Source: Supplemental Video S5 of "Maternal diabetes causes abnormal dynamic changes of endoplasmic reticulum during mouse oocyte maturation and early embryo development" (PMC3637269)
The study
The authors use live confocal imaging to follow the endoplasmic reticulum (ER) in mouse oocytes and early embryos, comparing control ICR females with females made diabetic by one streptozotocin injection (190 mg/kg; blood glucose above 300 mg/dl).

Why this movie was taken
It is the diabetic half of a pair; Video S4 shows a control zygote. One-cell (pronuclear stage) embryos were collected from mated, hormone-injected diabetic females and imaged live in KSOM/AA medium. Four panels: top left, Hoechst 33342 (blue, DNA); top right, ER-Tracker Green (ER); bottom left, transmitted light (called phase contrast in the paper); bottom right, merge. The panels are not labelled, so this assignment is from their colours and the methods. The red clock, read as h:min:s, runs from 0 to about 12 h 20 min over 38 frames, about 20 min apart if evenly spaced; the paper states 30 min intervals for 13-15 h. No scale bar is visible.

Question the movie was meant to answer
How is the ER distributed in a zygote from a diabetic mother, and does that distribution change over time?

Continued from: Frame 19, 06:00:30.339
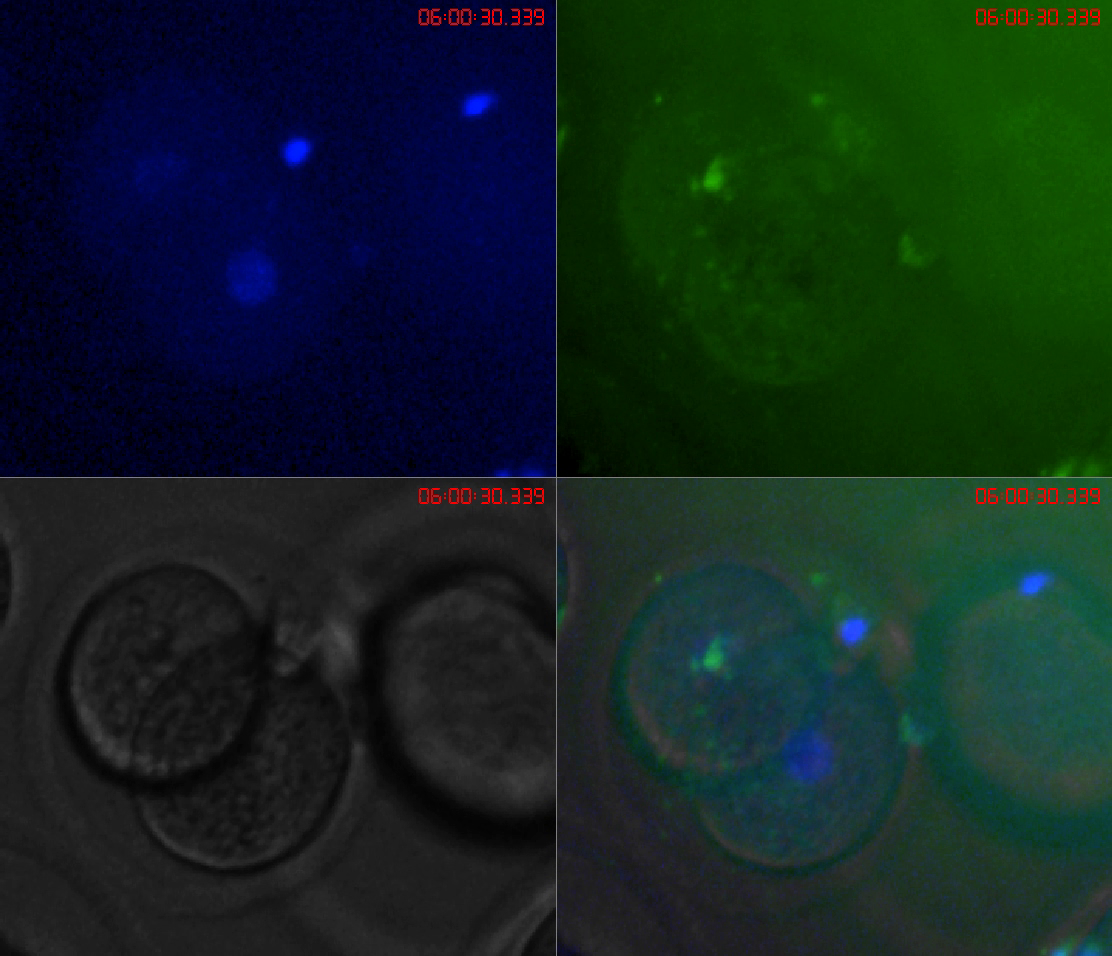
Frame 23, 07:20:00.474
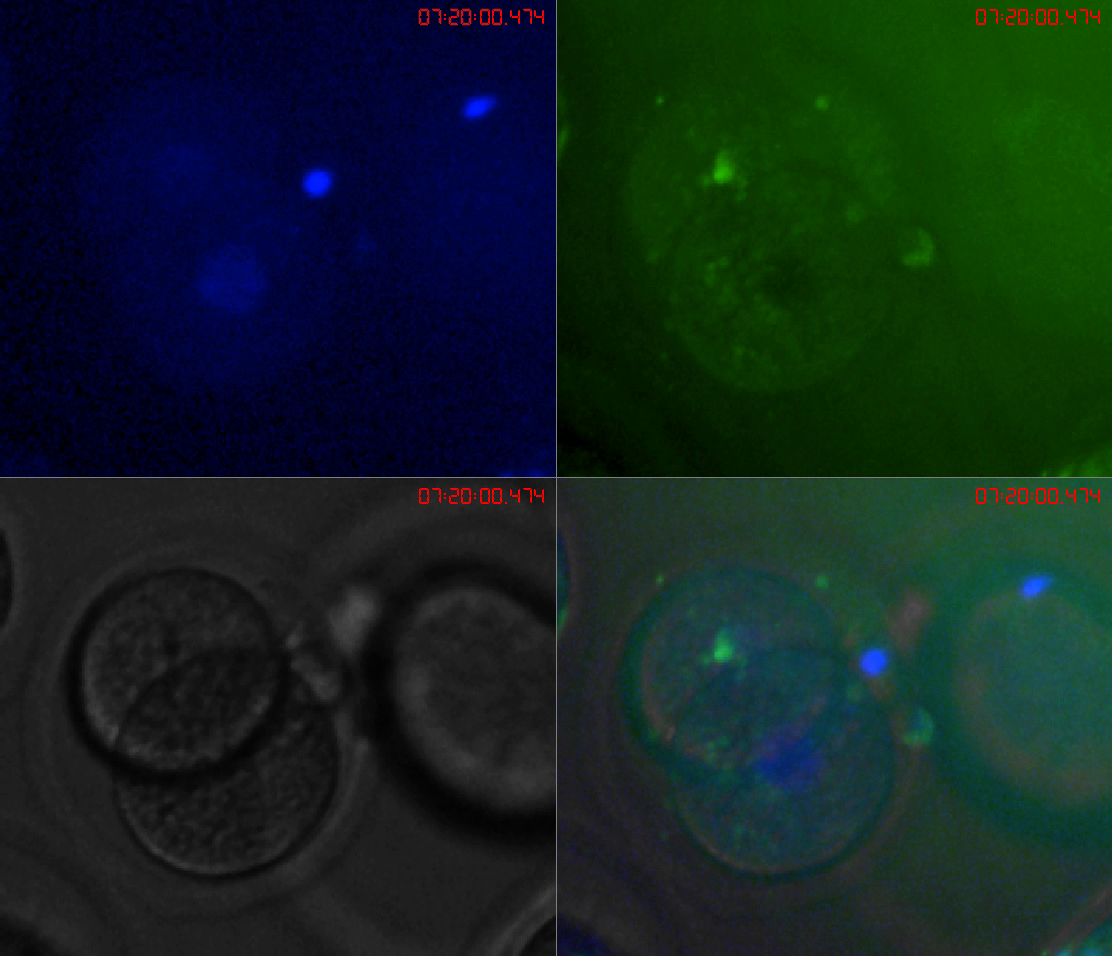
Both blastomeres are settling into their first interphase as the clearer nucleus keeps growing. Over 80 minutes its Hoechst disc steadily widens by about 30% in diameter and dims, while its summed signal stays nearly constant; this favours decondensation and nuclear import over bleaching. In mouse embryos, DNA replication starts soon after the first cleavage, but no rise in Hoechst signal shows it here. The sister's nucleus is also broader and fainter, probably partly out of focus.

The ER-Tracker-poor zone over the enlarging nucleus persists and deepens, still without a perinuclear shell. Puncta have become coarser and more clustered beside it, where the blastomeres overlap. These could be small ER aggregates or dye-accumulating vesicles, and one plane cannot assign all of them to one cell.

The brightest ER-Tracker patch shifts with its blastomere at first, then stays put after 06:20 while the blastomere and the sister's nucleus move on, so it is more likely material above or below the cell than perinuclear ER. A rounded body near the neighbouring embryo carries a crescent of ER-Tracker and faint Hoechst signal. It drifted in through the medium after about 04:00, so it is a loose fragment rather than this embryo's polar body.

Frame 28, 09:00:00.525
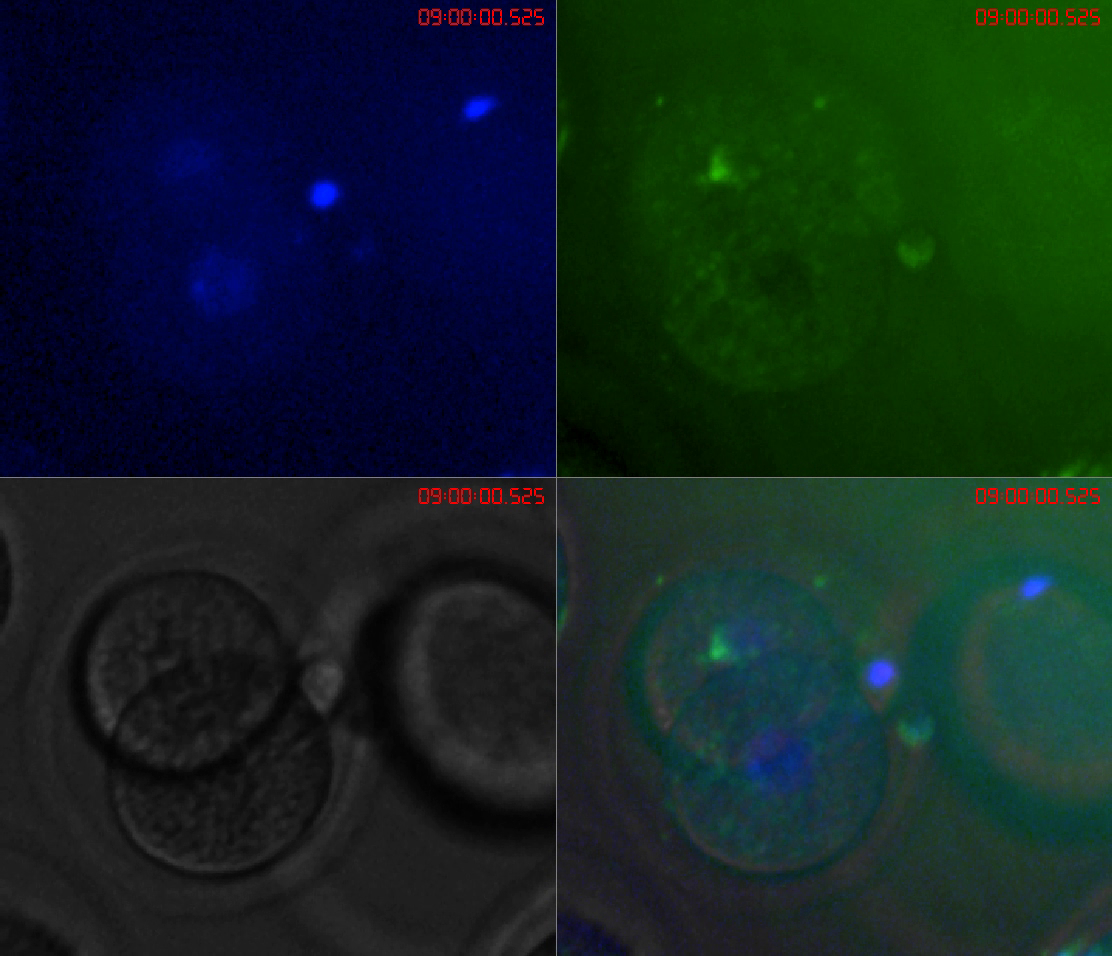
Both daughter nuclei have largely stopped expanding and are now organizing their chromatin, as expected of two-cell interphase. The clearer nucleus keeps about the same diameter over these 100 minutes. From about 08:00 its even Hoechst disc turns mottled, with a brighter focus persisting near one edge and darker spots inside. In mouse embryos, AT-rich pericentromeric DNA binds Hoechst strongly and gathers around nucleolus precursor bodies, so this is probably heterochromatin clustering around them. Its summed Hoechst signal also begins to rise, by about 15%; replication could do this, but so could continuing dye uptake. The sister's nucleus gradually becomes better defined, through maturation or a focus change.

The ER-Tracker-poor zone remains a round void matching the nucleus, still without a bright shell. The coarse puncta beside it persist, while granules elsewhere in that blastomere become slightly more prominent, as small ER clusters or vesicles accumulate or come into focus. The brightest patch stays put as the sister's nucleus moves out from under it, so the two are not attached.

A faint Hoechst speck persists near the cleft, either a micronucleus or extracellular DNA.

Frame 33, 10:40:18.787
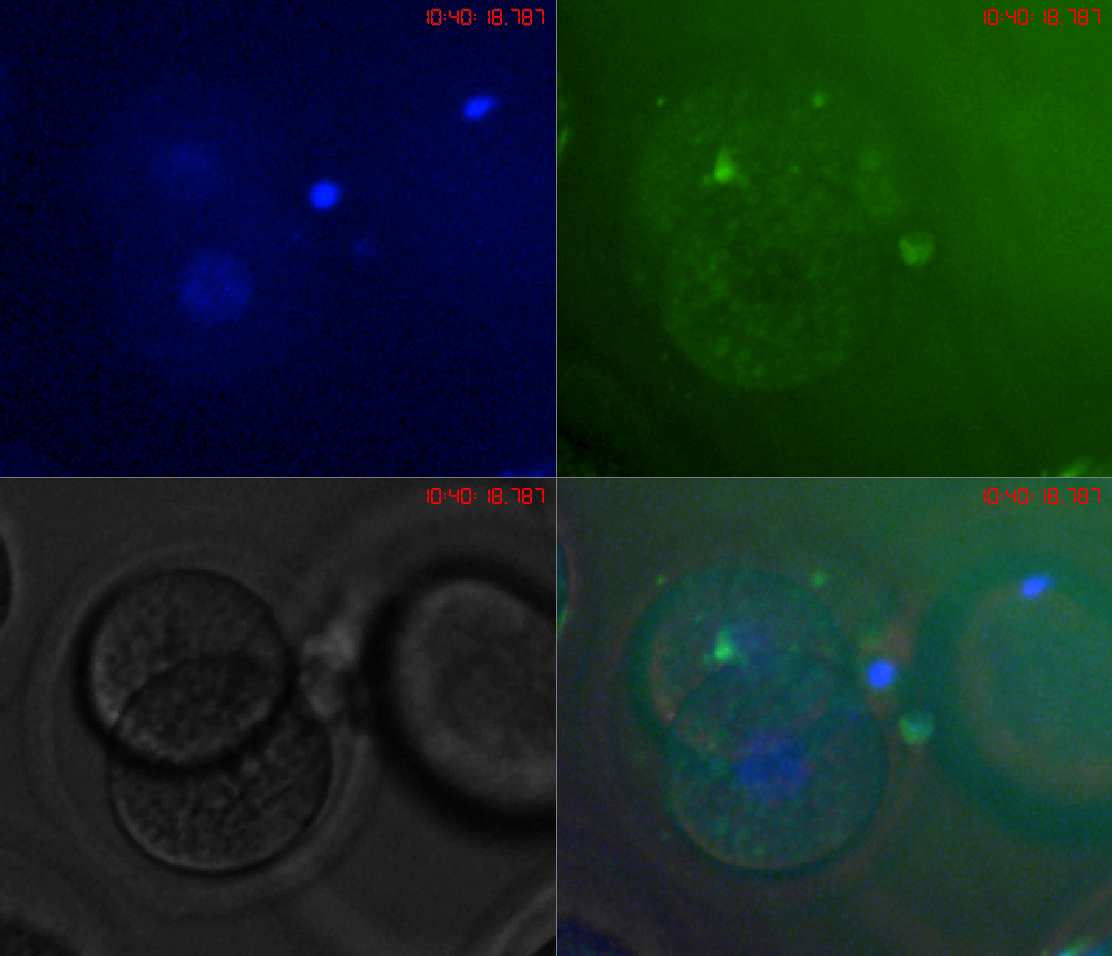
The two-cell embryo remains in interphase, with nuclear growth essentially at a plateau and no sign of a second mitosis. Over these 100 minutes the clearer nucleus keeps nearly the same diameter and moves slightly within its blastomere. Its Hoechst-poor spots persist, supporting nucleolus precursor bodies, but the bright edge focus softens until the surrounding chromatin looks more even. Nuclear rotation or continued chromatin rearrangement could explain this. Its summed Hoechst signal climbs by roughly another tenth at constant size, as DNA replication would do, although continuing dye uptake cannot be excluded. The sister's nucleus stays diffuse.

The ER still forms no perinuclear shell or cortical accumulation. The ER-Tracker-poor void over the clearer nucleus gradually loses contrast; because Hoechst still shows an intact-looking nucleus, cytoplasm above or below the plane probably blurs it, rather than ER entering the nucleus. Scattered ER-Tracker granules become more prominent in both blastomeres, fitting small ER clusters or dye-accumulating vesicles rather than one growing aggregate. Overall cytoplasmic signal drifts up, but the medium brightens with it. The brightest patch stays beside the sister's nucleus with no clear change in size, which suggests a stable deposit, either a membrane aggregate or debris, not a transient ER response.

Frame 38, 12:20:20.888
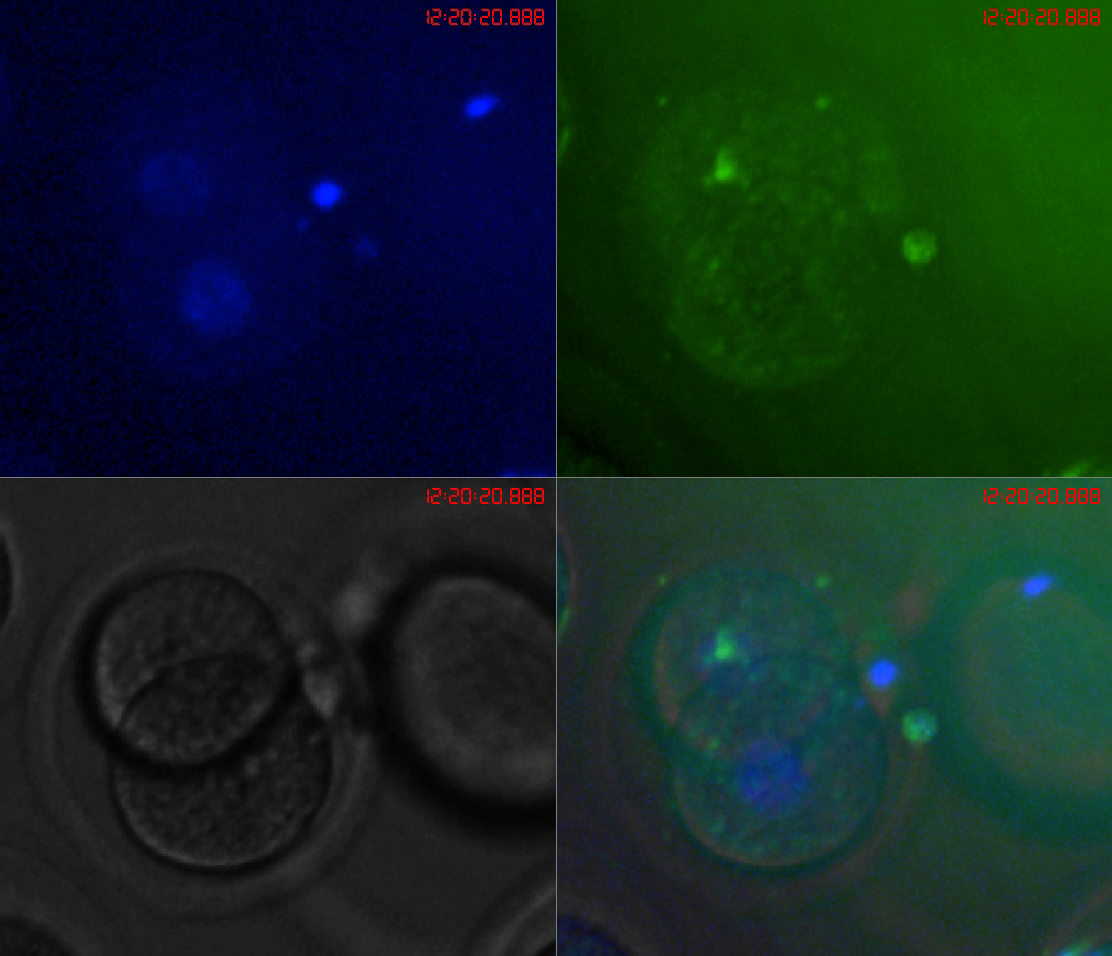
The two-cell embryo ends the movie still in interphase, about seven hours after cleavage, with no chromatin condensation or second furrow. That is not evidence of arrest, because mouse two-cell blastomeres normally spend most of a day in this cycle, largely in G2, while activating the embryonic genome. The clearer nucleus holds its diameter and Hoechst-poor spots, and its summed Hoechst signal rises by nearly another fifth, again compatible with replication or dye uptake. Its sister gradually resolves into a round disc of similar size, so it had probably been out of focus, and the two blastomeres look matched in nuclear state.

The ER remains weak and granular in both cells, without a perinuclear shell or cortical clusters, and the void over the clearer nucleus fades further. The brightest ER-Tracker patch now overlaps the sister nucleus, which shifted while the patch stayed put; this favours material above or below the nucleus over a juxtanuclear aggregate. The small Hoechst speck sharpens at the blastomere margin, making extracellular DNA likelier than a micronucleus.

Overall, this embryo cleaved without large-scale ER relocation detectable here; attributing that to maternal diabetes requires the control and more embryos.

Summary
A mouse zygote carries two parental genomes in one cytoplasm and must unite and segregate them at its first mitosis. Its ER, which stores calcium and makes protein and lipid, has to be shared between the daughters. This zygote stayed interphase-like, with diffuse Hoechst patches, through the early hours. By 03:20 its chromatin had condensed into two main masses, which converged into one plate-like array and probably entered anaphase near 05:00. By 05:20 it had cleaved into two blastomeres, each with one DNA mass lying on the anaphase axis. The compact third DNA mass seen then was most likely an overlying polar body, since it later lay outside both cells.

Both daughter nuclei then decondensed. The clearer one more than doubled in diameter by 07:20, then nearly held its size with Hoechst-poor spots, probably nucleolus precursor bodies. The embryo remained in two-cell interphase at 12:20. ER-Tracker stayed dispersed in the cytoplasm throughout. It became slightly more granular from about 02:40, brightened by about a quarter and coarsened at cleavage, and grew more granular in both blastomeres later.

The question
The movie answers this partly. In this embryo the ER is dispersed through the cytoplasm, with a faint cortical rim in the zygote (00:00, 01:40), a slight dip over the pronuclei and chromosomes, and no dense shell around them. After cleavage, both blastomeres contain dispersed, granular ER (05:20, 12:20), with coarser puncta where they overlap and an ER-Tracker-poor zone over the clearer nucleus (07:20). The distribution therefore changes in brightness and texture, most sharply at cleavage, without detectable relocation to the nuclei, spindle region or cortex. The control zygote of Video S4 also has dispersed, granular ER. It cleaves between 05:40 and 06:00 with a similar abrupt brightening, and shows coarse granules afterwards, so these features are not specific to the diabetic embryo. Its ER-Tracker signal is brighter at the two-cell stage, but display and dye loading may differ. Weak label, high medium background and a single plane could hide finer remodelling, and a diabetic effect cannot be judged from one pair.

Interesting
First, the two main chromatin masses at 03:20 converged before division, with a small third fragment nearby that shifted toward them and faded. The masses could be parental chromosome sets on initially separate spindles, as described in other mouse zygotes [PMC8563290], and the fragment stray chromosomes, an extra pronucleus's DNA or out-of-focus polar-body DNA. Confidence is moderate for the parental sets and low for the fragment. Live H2B and tubulin imaging in z-stacks, with parent-specific centromere labels, would test this.

Second, ER-Tracker brightened and coarsened in both blastomeres within the 20 minutes of cleavage, while the medium barely changed. The ER may be packed more densely after mitosis, or the plane may cut the smaller cells differently; the later granules could also be lysosomes or lipid-rich vesicles taking up dye. Confidence is high for the change and low for its cause. A luminal KDEL-tagged reporter in z-stacks, with lysosome and lipid dyes, would distinguish them.

Third, the clearer daughter nucleus kept nearly the same diameter after 07:20 while its summed Hoechst signal rose by about half by 12:20. This could be DNA replication in the two-cell S phase, but continuing dye uptake is possible, since extracellular DNA also brightens in the control movie. Confidence is low. EdU pulses or a PCNA reporter would test this.

